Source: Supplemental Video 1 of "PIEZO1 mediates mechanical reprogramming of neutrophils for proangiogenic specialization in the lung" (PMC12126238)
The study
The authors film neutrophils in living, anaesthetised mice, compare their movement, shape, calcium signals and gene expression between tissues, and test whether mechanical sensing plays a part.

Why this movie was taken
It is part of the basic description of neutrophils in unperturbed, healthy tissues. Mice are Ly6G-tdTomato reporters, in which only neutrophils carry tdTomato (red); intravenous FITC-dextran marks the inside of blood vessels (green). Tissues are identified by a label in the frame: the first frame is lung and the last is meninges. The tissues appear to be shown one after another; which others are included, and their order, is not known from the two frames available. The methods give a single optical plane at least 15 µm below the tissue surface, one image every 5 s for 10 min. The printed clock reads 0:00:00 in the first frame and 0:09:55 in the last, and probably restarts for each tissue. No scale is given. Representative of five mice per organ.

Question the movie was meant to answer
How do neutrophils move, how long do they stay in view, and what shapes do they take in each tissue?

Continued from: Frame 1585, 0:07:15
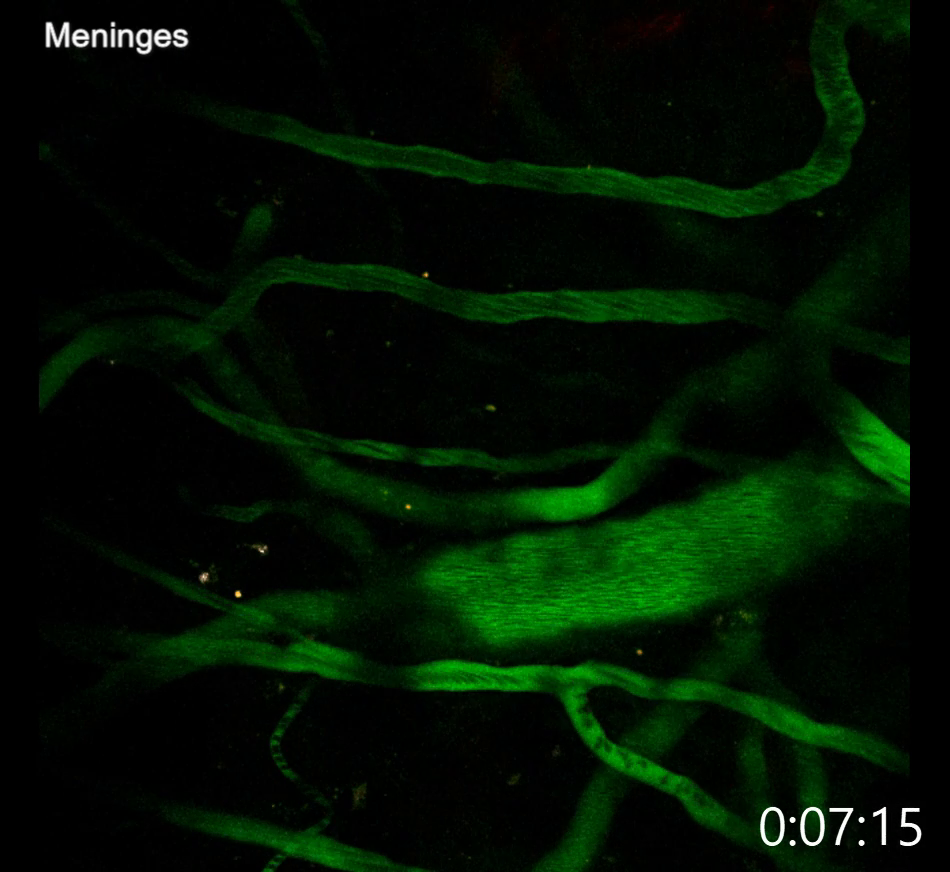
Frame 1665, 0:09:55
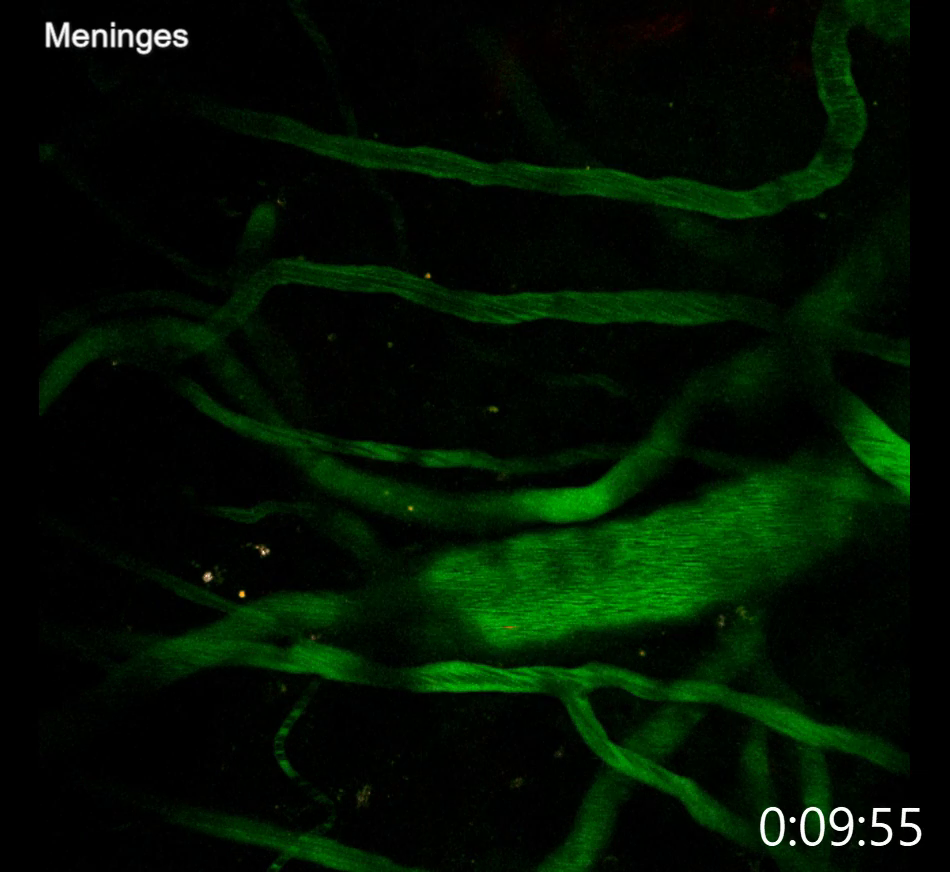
The resting meninges keep carrying neutrophils, and the blood still sweeps them through without visible capture. Thin tdTomato streaks appear inside the broadest vessel at 7:45, 8:10 and 8:40, and at 9:55 another lies near its lower wall. Each is absent from the neighbouring images and runs along the flow like the red-cell streaks; the one at 7:45 is broken into segments, as a fast cell crossing successive scan lines would be. A rolling or adherent cell should look fuller and recur, even near the wall. This fits a wide vessel that cannot trap cells by size and endothelium that is weakly adhesive at rest.

Flow in the forked vessel's lower branch has recovered: separate red cells at 7:15 give way to streaks by 7:40, which persist in every sample to 9:55. The autofluorescent specks keep their sites. No neutrophil lodges, crawls or leaves a vessel, in contrast to lung and spleen.

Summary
In unperturbed tissue, neutrophil behaviour seems to depend on what the local vessels and matrix allow. The resting lung keeps one cell in an alveolar septum for the whole recording and others for several minutes, while about half of the bright cells last no more than about fifteen seconds (0:00:00–0:10:30). The liver passes most cells within seconds; a few stay a minute or two, and one adheres at a sinusoid convergence, reshaping slowly, until 9:10–9:25. The spleen holds the most: about twenty cells stay put from 0:55 to 5:10 and about two dozen from 5:10 to 9:15, outside the flowing channels, while one crawls at roughly 18 µm/min at the end and another is carried about 35 µm in some fifteen seconds (0:45–1:00). The kidney releases most cells within a minute but keeps one from 1:35 to 9:55. In brain, cells flow through one capillary at 9:35–9:55. In the meninges, single-image streaks from 0:15 to 9:55 show rapid carriage. No swarm or clear entry into airspace, brain or meningeal tissue is seen. Narrow vessels, adhesion and open cords probably combine to set retention; in other work, whether lung retention is active or mechanical is still debated (PMC7683517).

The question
The movie answers partly. Retention is clearest in lung and spleen, brief for most liver and kidney cells with one long stay in each, and not seen in brain or meninges. Movement is mainly arrest plus passage by flow; one lung cell squeezes forward in steps (7:30–8:35), the best crawling is in spleen (1:40–2:40, 9:15–9:55), and slower crawling is likely in liver (0:00–2:50, and reshaping at the convergence from 3:00 to 6:40). Shapes are round in spleen (9:55), compact to drawn out in liver (6:00, 10:20), elongated, lobed or dumbbell in lung (0:00:00, 7:45), short and rod-like or angular in kidney, and moulded to the capillary in brain (9:35, 9:55). Meningeal streaks show speed, not shape. One shifting plane and unequal fields prevent firm dwell times or counts, and mechanical sensing is not tested.

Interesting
1. One lower meningeal branch alternates between red-cell streaks, separate cells and nearly clear plasma (3:35–4:50), then recovers by 7:40. The parent and upper branch also carry fewer red cells in the clear spells, so the cause is probably upstream: arteriolar tone, or anaesthesia. I am fairly confident of the change, not its cause. Line-scan velocity, arteriole diameter and awake imaging would test it.

2. A neutrophil at a brain capillary bend at 9:35 seems to be about 60 µm along the vessel at 9:40, and a second is at the bend at 9:55. Both have bright plasma ahead, as if each moves more slowly than the red cells. Confidence in fast carriage is moderate, since identity across five seconds is assumed; slowing at the bend is a guess. Fast volumetric imaging with red-cell velocity and integrin blockade would separate geometry from adhesion.

3. The lodged kidney neutrophil enters a perfused capillary at 1:35 and stays over eight minutes, while the rod-like cells elsewhere leave within a minute. Its dextran fades, but so does the whole field, so plugging is not shown. The long stay is fairly certain; adhesion versus a tight fit is open. Z-stacks with a wall marker, local flow recordings and integrin blockade would decide.

